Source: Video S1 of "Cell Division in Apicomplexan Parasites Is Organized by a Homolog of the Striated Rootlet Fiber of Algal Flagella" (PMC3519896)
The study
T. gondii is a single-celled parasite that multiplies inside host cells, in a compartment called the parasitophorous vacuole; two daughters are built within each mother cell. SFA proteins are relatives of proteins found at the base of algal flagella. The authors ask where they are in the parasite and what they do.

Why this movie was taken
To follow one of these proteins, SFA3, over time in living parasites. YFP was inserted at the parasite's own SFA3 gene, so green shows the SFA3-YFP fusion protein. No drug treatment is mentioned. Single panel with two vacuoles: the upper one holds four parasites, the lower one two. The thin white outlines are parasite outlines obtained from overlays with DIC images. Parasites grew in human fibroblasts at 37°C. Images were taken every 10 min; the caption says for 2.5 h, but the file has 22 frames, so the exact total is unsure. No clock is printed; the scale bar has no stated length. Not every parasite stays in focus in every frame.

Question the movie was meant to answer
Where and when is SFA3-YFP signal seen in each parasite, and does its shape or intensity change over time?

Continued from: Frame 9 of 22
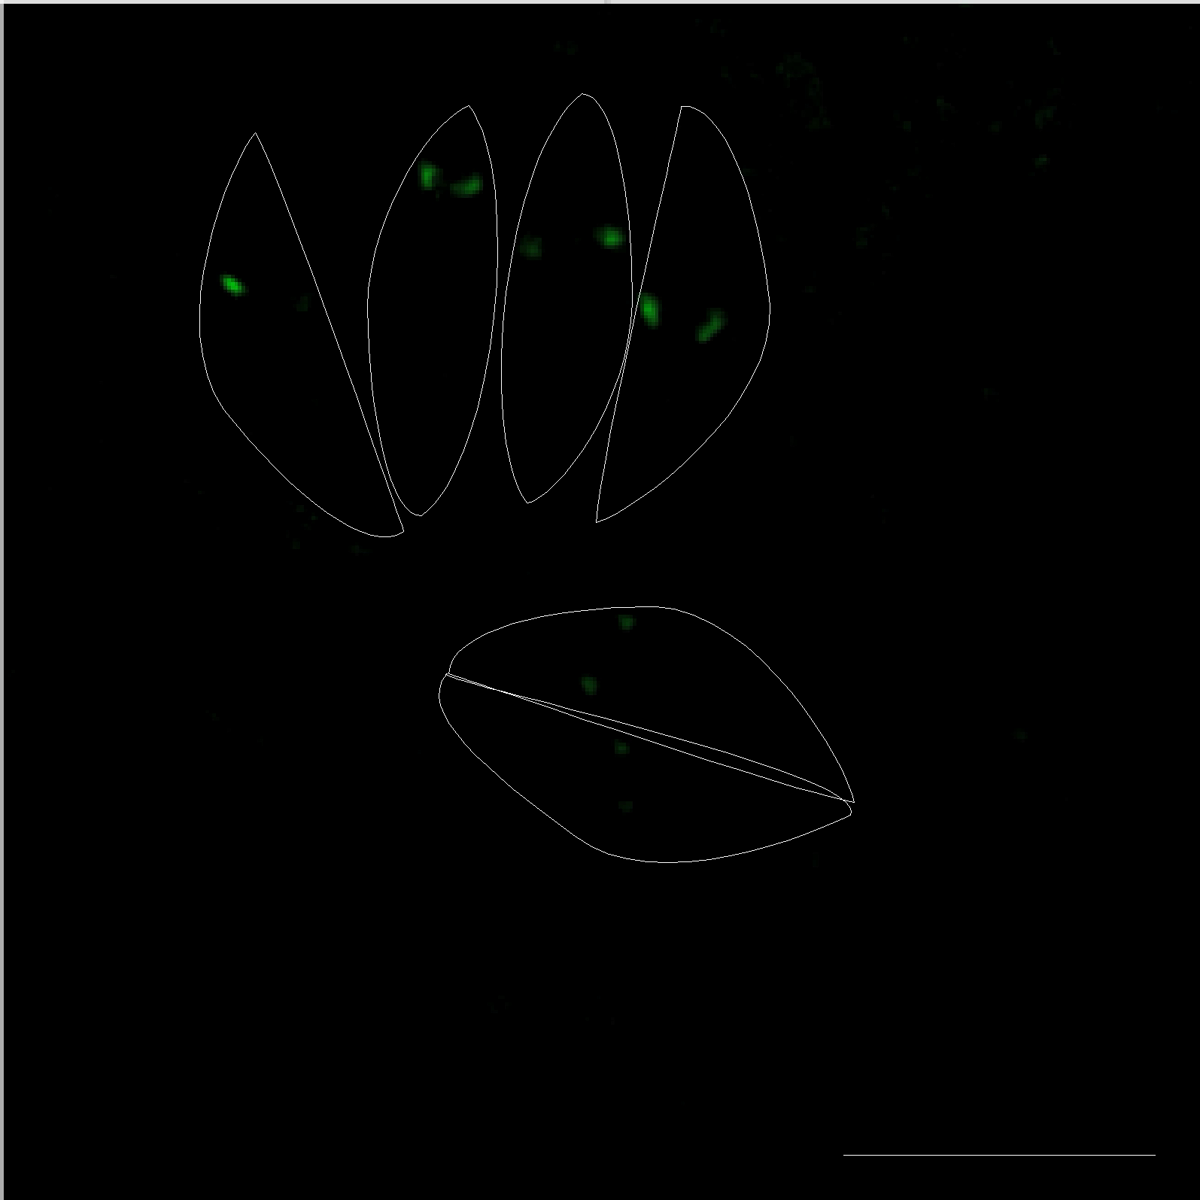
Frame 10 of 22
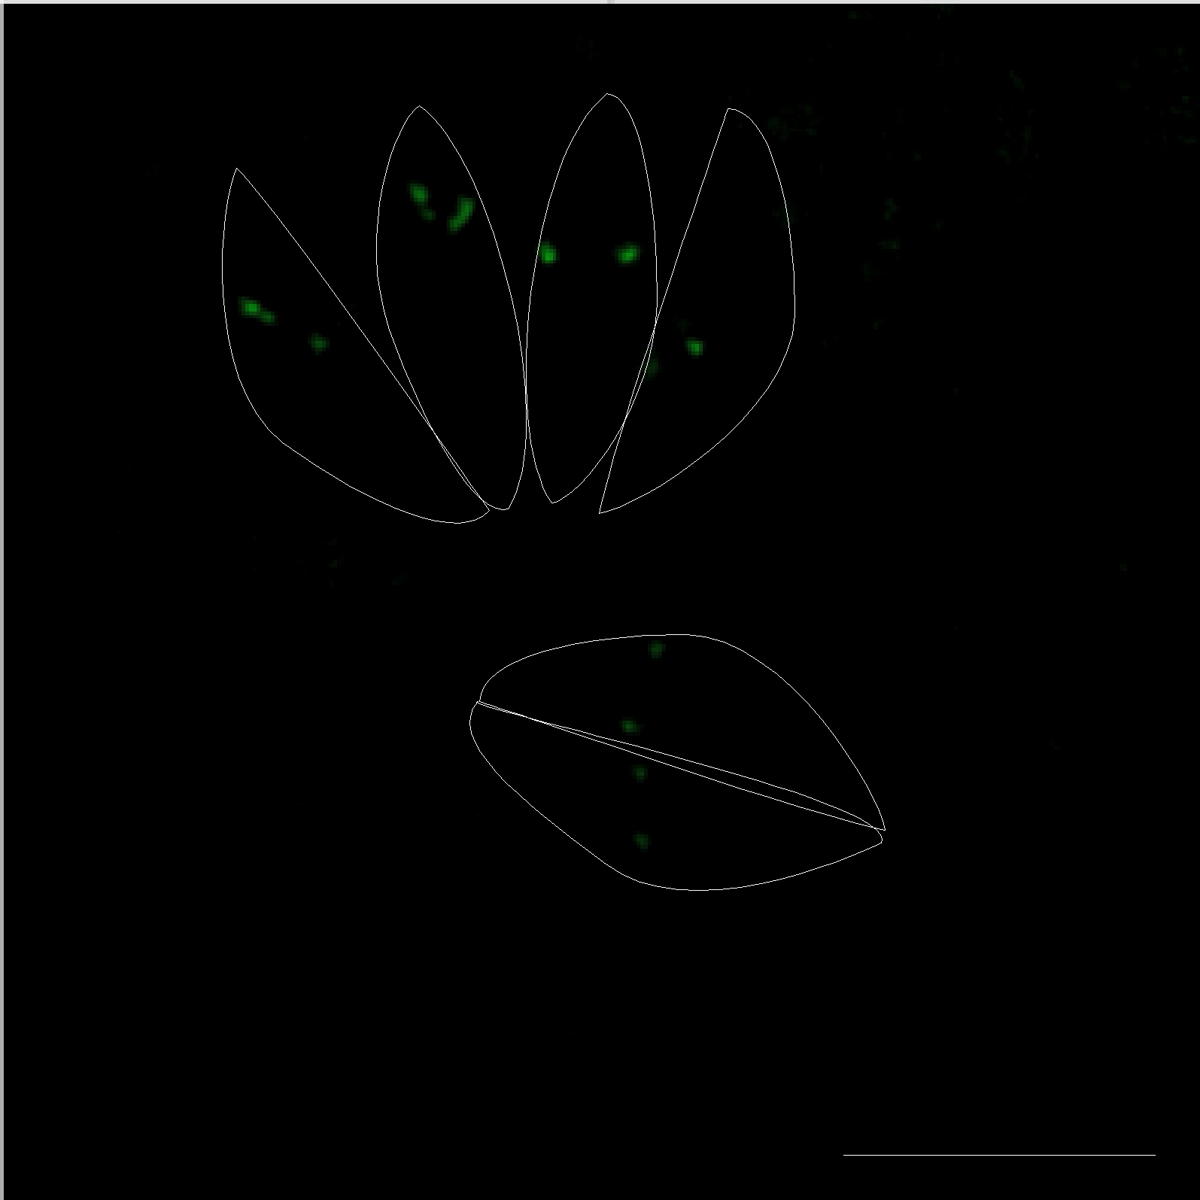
SFA3 now forms short fibers at both sites in one inner sister of the four, matching one fiber per future daughter. One fiber is a bent rod; the other is a bright focus with a fainter tail. Both run obliquely toward the mother's midline and shared ends, forming a rough V. In its outer neighbour, one structure also has a brighter end and a dimmer tail. The bright end may be the compact assembly site and the tail newer growth, but tilt in depth could produce the same unevenness.

The other outer sister's rod now looks like a dot and its partner is very dim. Both probably turned or left the focal plane, since these fibers are unlikely to have dissolved while its sisters' persist. The remaining inner sister keeps two compact foci, and its dim one has recovered, again favouring depth.

The younger pair retains two dots per parasite, marginally brighter and without fibers. Their persistence supports a real, later start to SFA3 assembly there.

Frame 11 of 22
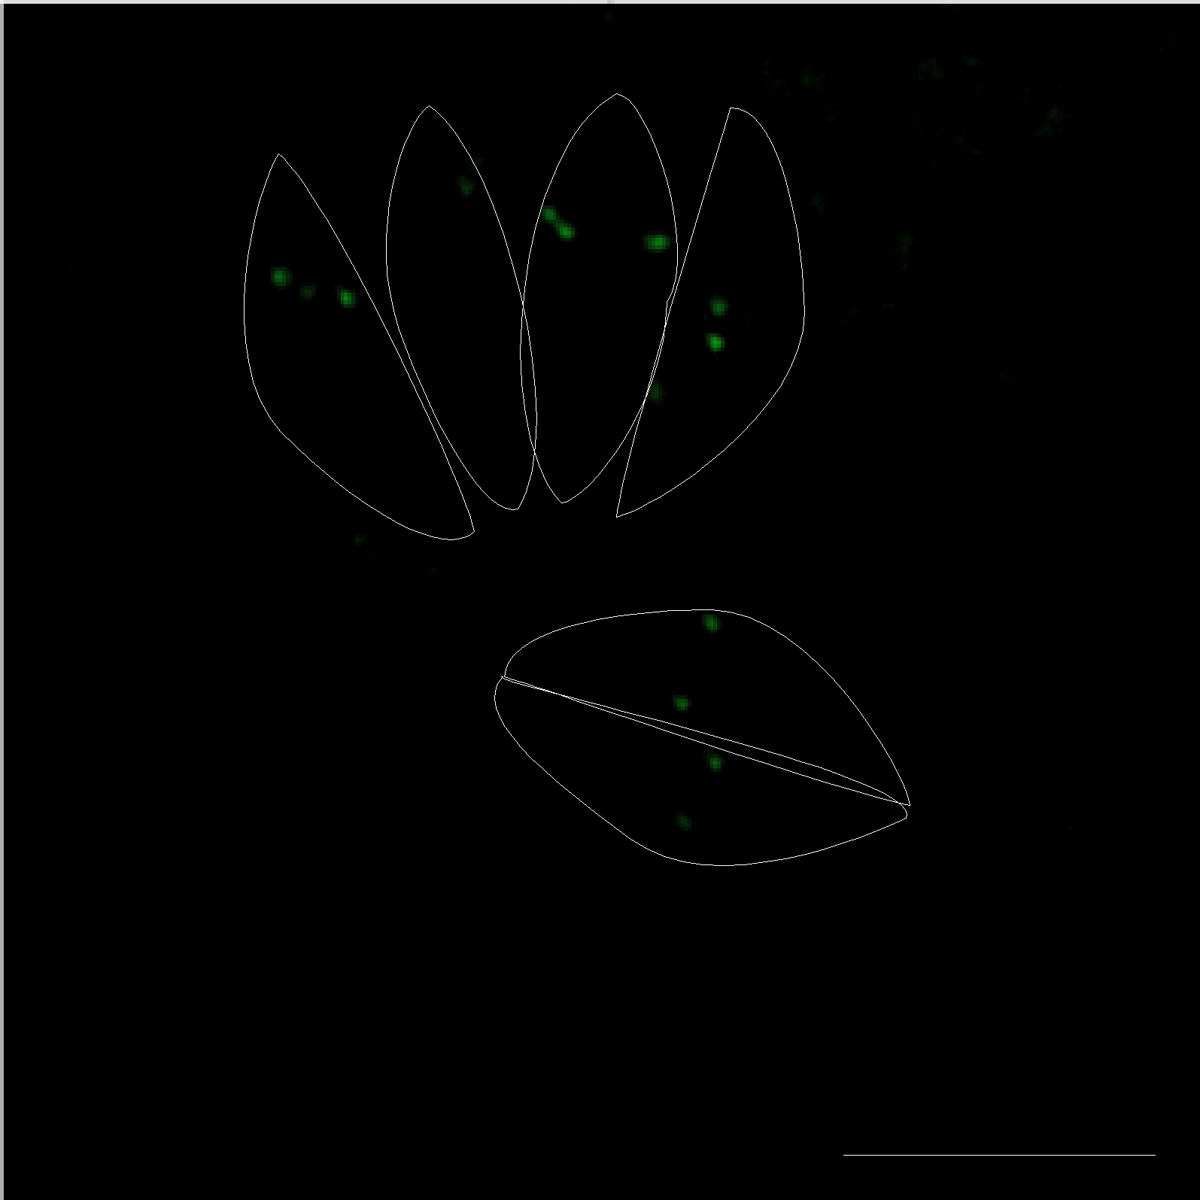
SFA3 now forms a rod in the other inner sister too, where one compact dot has become a short structure with two brighter ends and the second has become oval. In each outer sister, one structure appears as two spots, making three with the partner. A third assembly site is unlikely; the two spots are either the ends of one fiber, with the middle dim or bowed out of focus, or the pieces of a fiber that has broken. In another movie of this study, with the centrosome marked, a fiber lengthens away from the centrosome and then appears to break, leaving a rod at the centrosome and a separate dim speck, so breakage is a serious possibility here. In other work SFA fibers run from the centrosome to the daughter's apical end (PMC3519905), but neither is marked here. The two spots also weaken my idea of a bright assembly site with a fading tail.

The first inner sister has lost both clear fibers, leaving one faint streak near its edge. Focus change or rotation is likelier than complete disassembly, since fibers persist in its sisters.

The younger pair is still adding SFA3: its dots have brightened at nearly constant spacing, without obvious fibers, as in the older sisters' early phase.

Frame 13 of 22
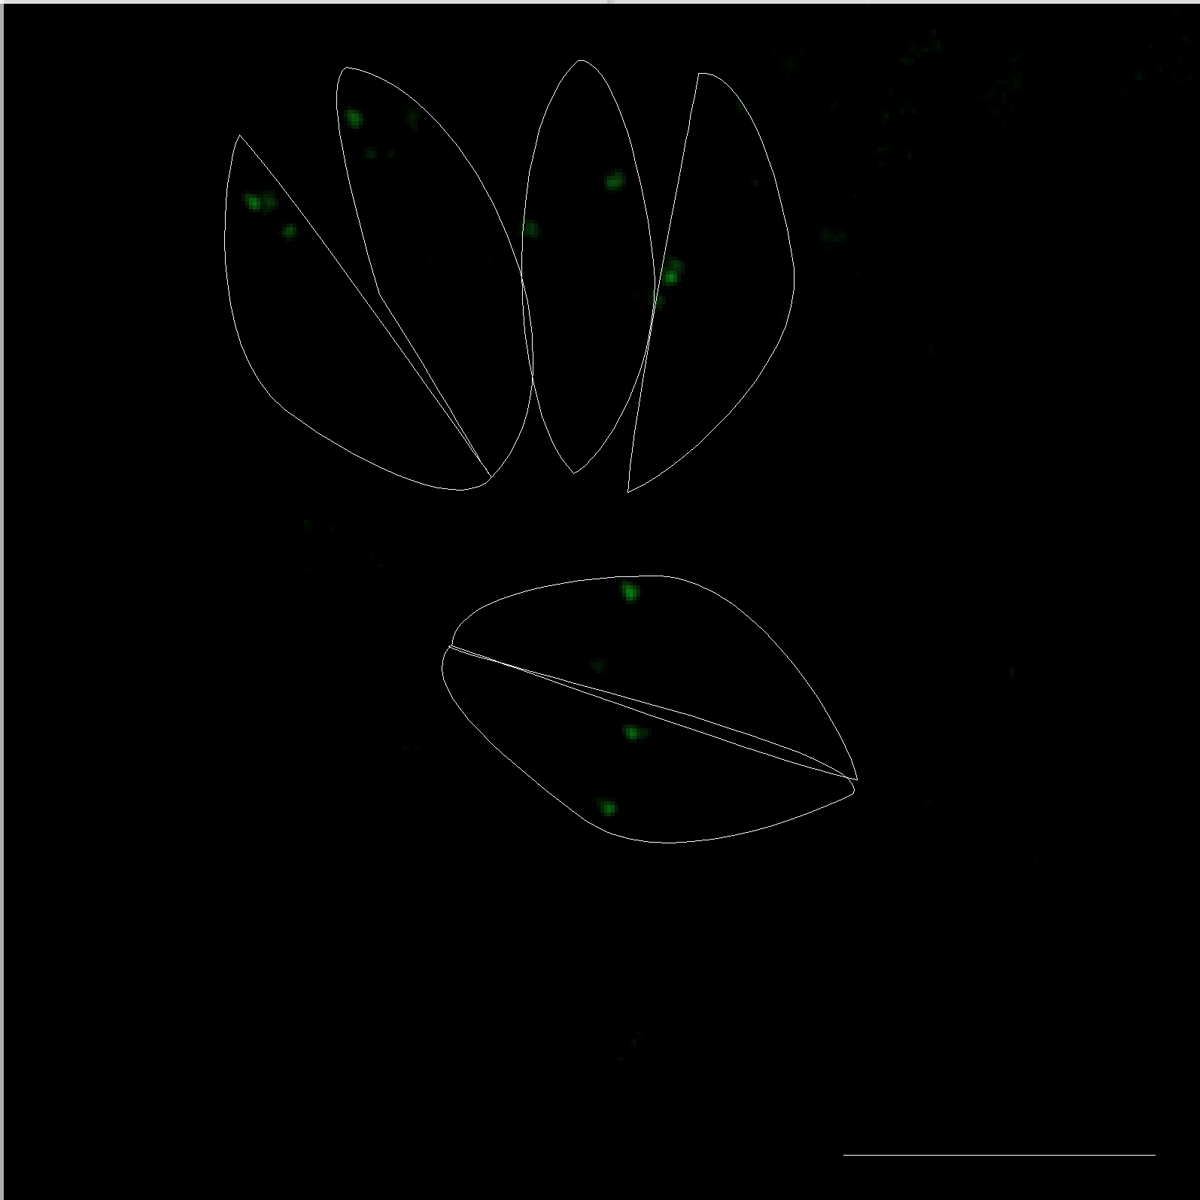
The older sisters' assembled SFA3 has probably passed its peak. The vacuole's summed signal has fallen by nearly 30% over the last 20 min, to about half of what it was at frame 8, while the younger pair's rose by more than a third. Bleaching alone would not separate the two vacuoles, though a difference in focus could.

The older fibers now appear mostly as separate spots rather than continuous rods. The outer sister with three spots showed four 10 min ago, two on each side, and its doubled spot is now on the side away from its inner neighbour. Either structure can therefore look double, which fits two fibers per mother better than a third assembly site. Each fiber could be intact with a thin middle, or broken in two. That inner neighbour, which had seemed to lose its fibers, again shows one bright and two or three dim spots near its probable apical end, so focus or rotation had hidden them. The other inner sister now shows a dimmer dot and an oval rather than a rod.

The younger pair mostly keeps compact foci. One has brightened while its partner dimmed, and one in the other parasite has a faint tail, a possible first hint of lengthening that needs to persist.

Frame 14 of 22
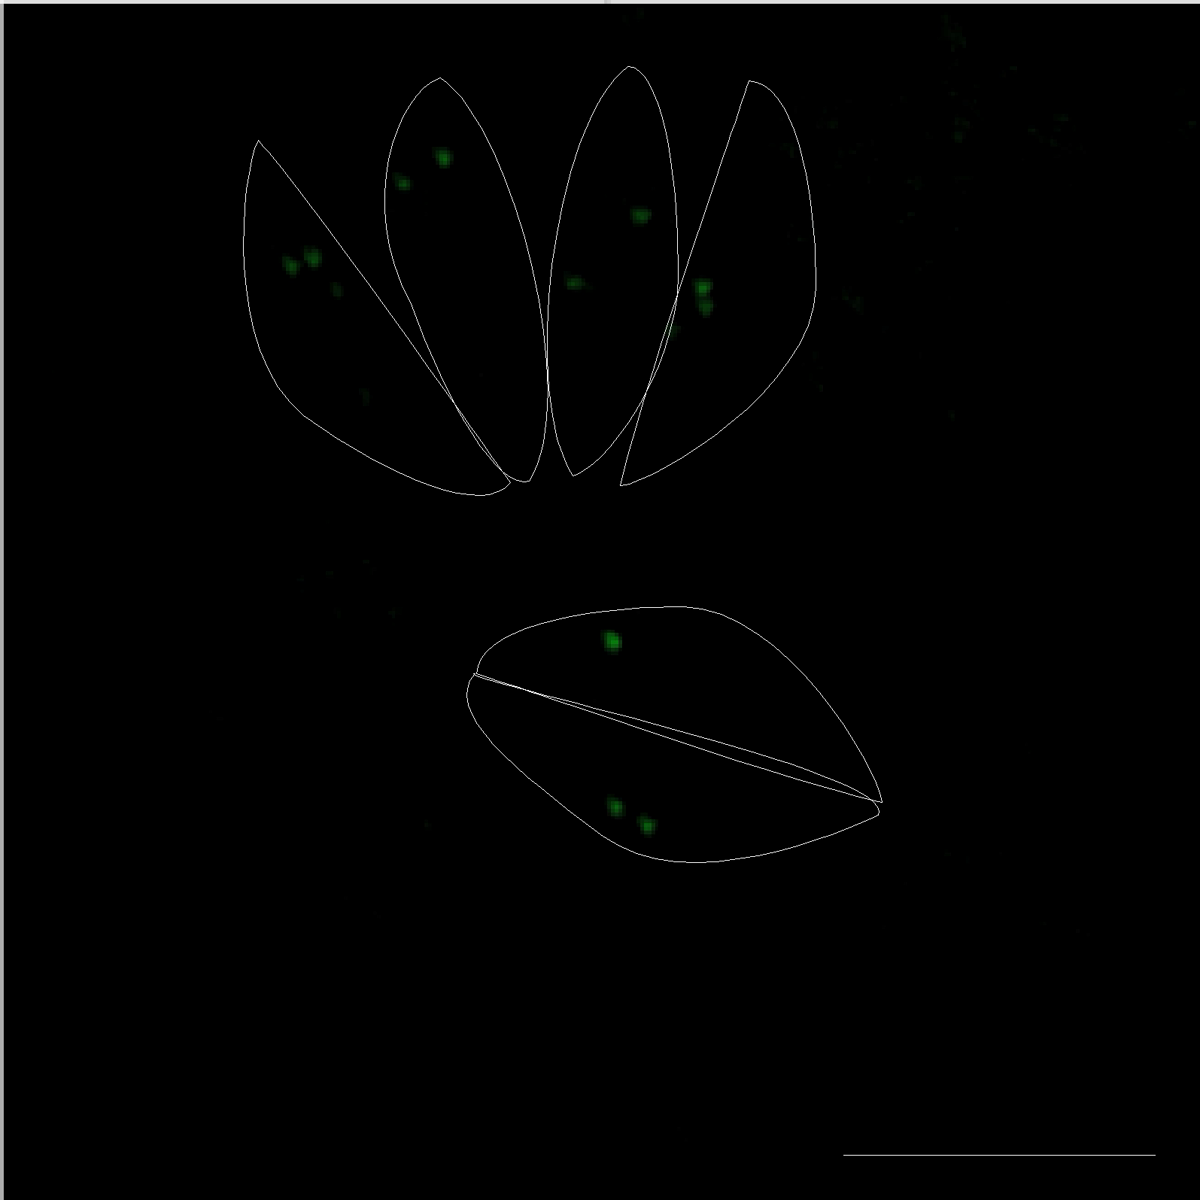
The older sisters still hold assembled SFA3 in every parasite, but its total amount is still slipping, by about 15% in 10 min, and there is no sign of further growth. The inner sister that seemed to lose its fibers again shows two compact dots near its probable apical end; its fibers may now be seen nearly end-on. Both outer sisters keep a doublet plus a dimmer third spot, consistent with two structures of which one shows both ends, or has broken in two, and the other lies deeper. The other inner sister keeps its pair at almost constant spacing, so any loss there is occurring without the two sites dispersing. Single spots flicker with focus, but the fall in the vacuole as a whole has now continued for several frames, which flicker explains less well.

The younger parasites retain compact, bright SFA3. One pair's spacing has more than halved, more likely through rotation than centrosomes coming back together, and its faint tail has not persisted, so that hint of lengthening is withdrawn. The other parasite shows only one focus, its partner probably overlapping or out of focus.

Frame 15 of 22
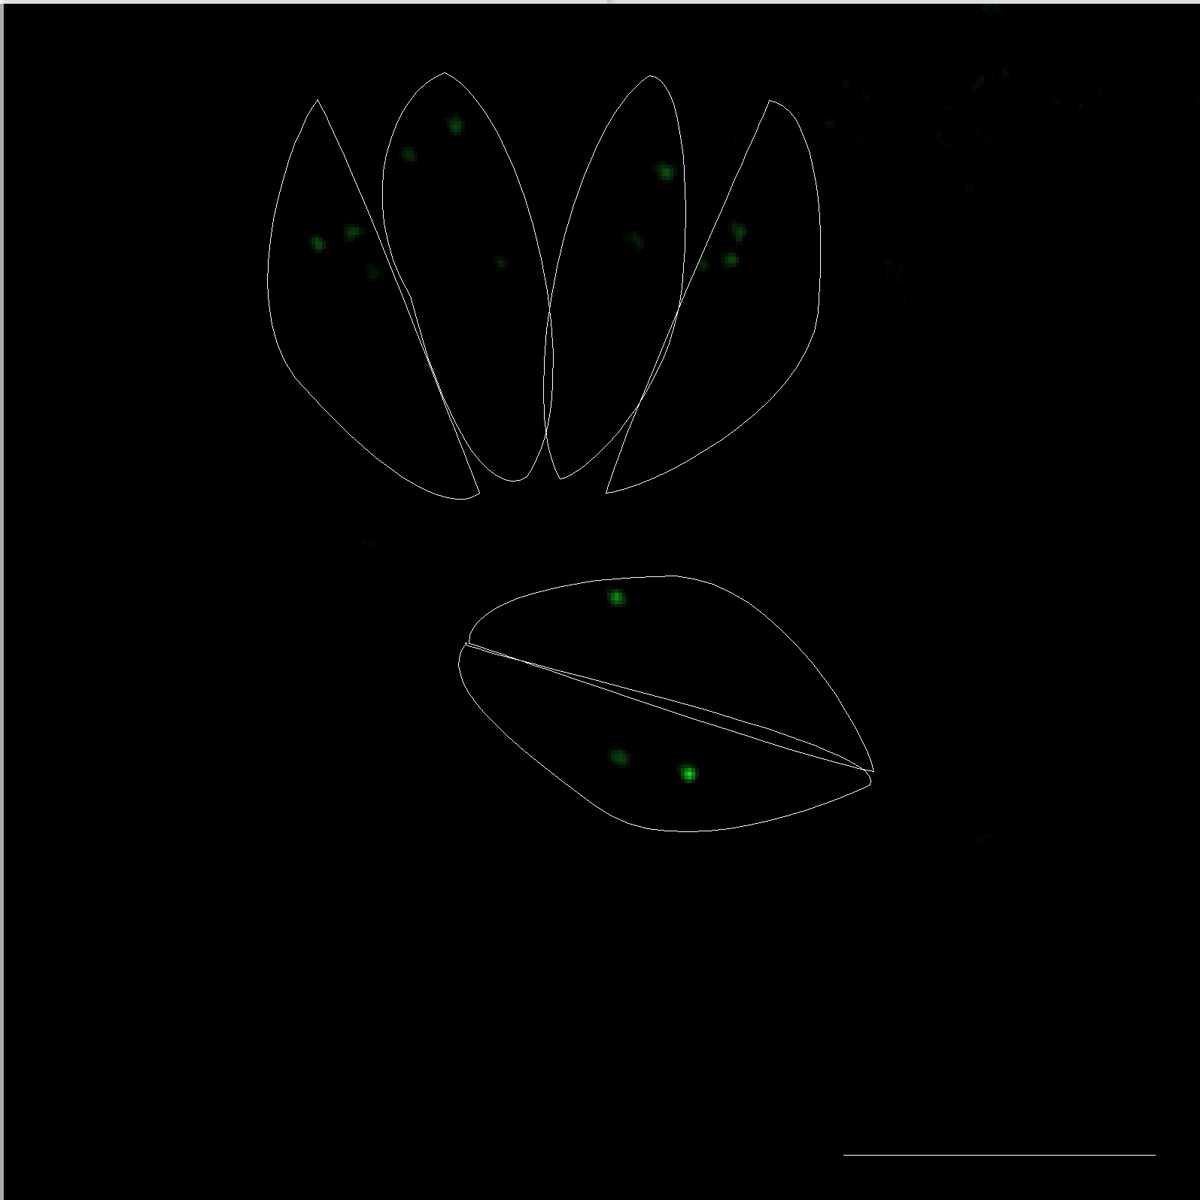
The older sisters are probably losing assembled SFA3, while the younger parasites keep theirs compact and bright. The older vacuole's summed signal has fallen again, by about a sixth, to roughly a third of its value at frame 8, whereas one younger focus is now the brightest in either vacuole. A focal difference between the vacuoles could still contribute.

In both outer sisters the two spots of the doublet now lie about half again as far apart. That fits pieces of a broken fiber separating, SFA3 being lost first from the middle, or two ends of a fiber turning flatter; with total signal falling, a fiber lengthening is less likely. One inner sister has gained a faint third spot well behind its apical pair. It could be a detached piece of fiber, but it is too dim and distant to assign. The other keeps one clear focus and a faint smear.

In one younger parasite the pair has reopened to about twice its spacing 10 min ago, supporting rotation as the cause of its earlier closing. Its sister still shows a single compact focus, so its partner remains unaccounted for.

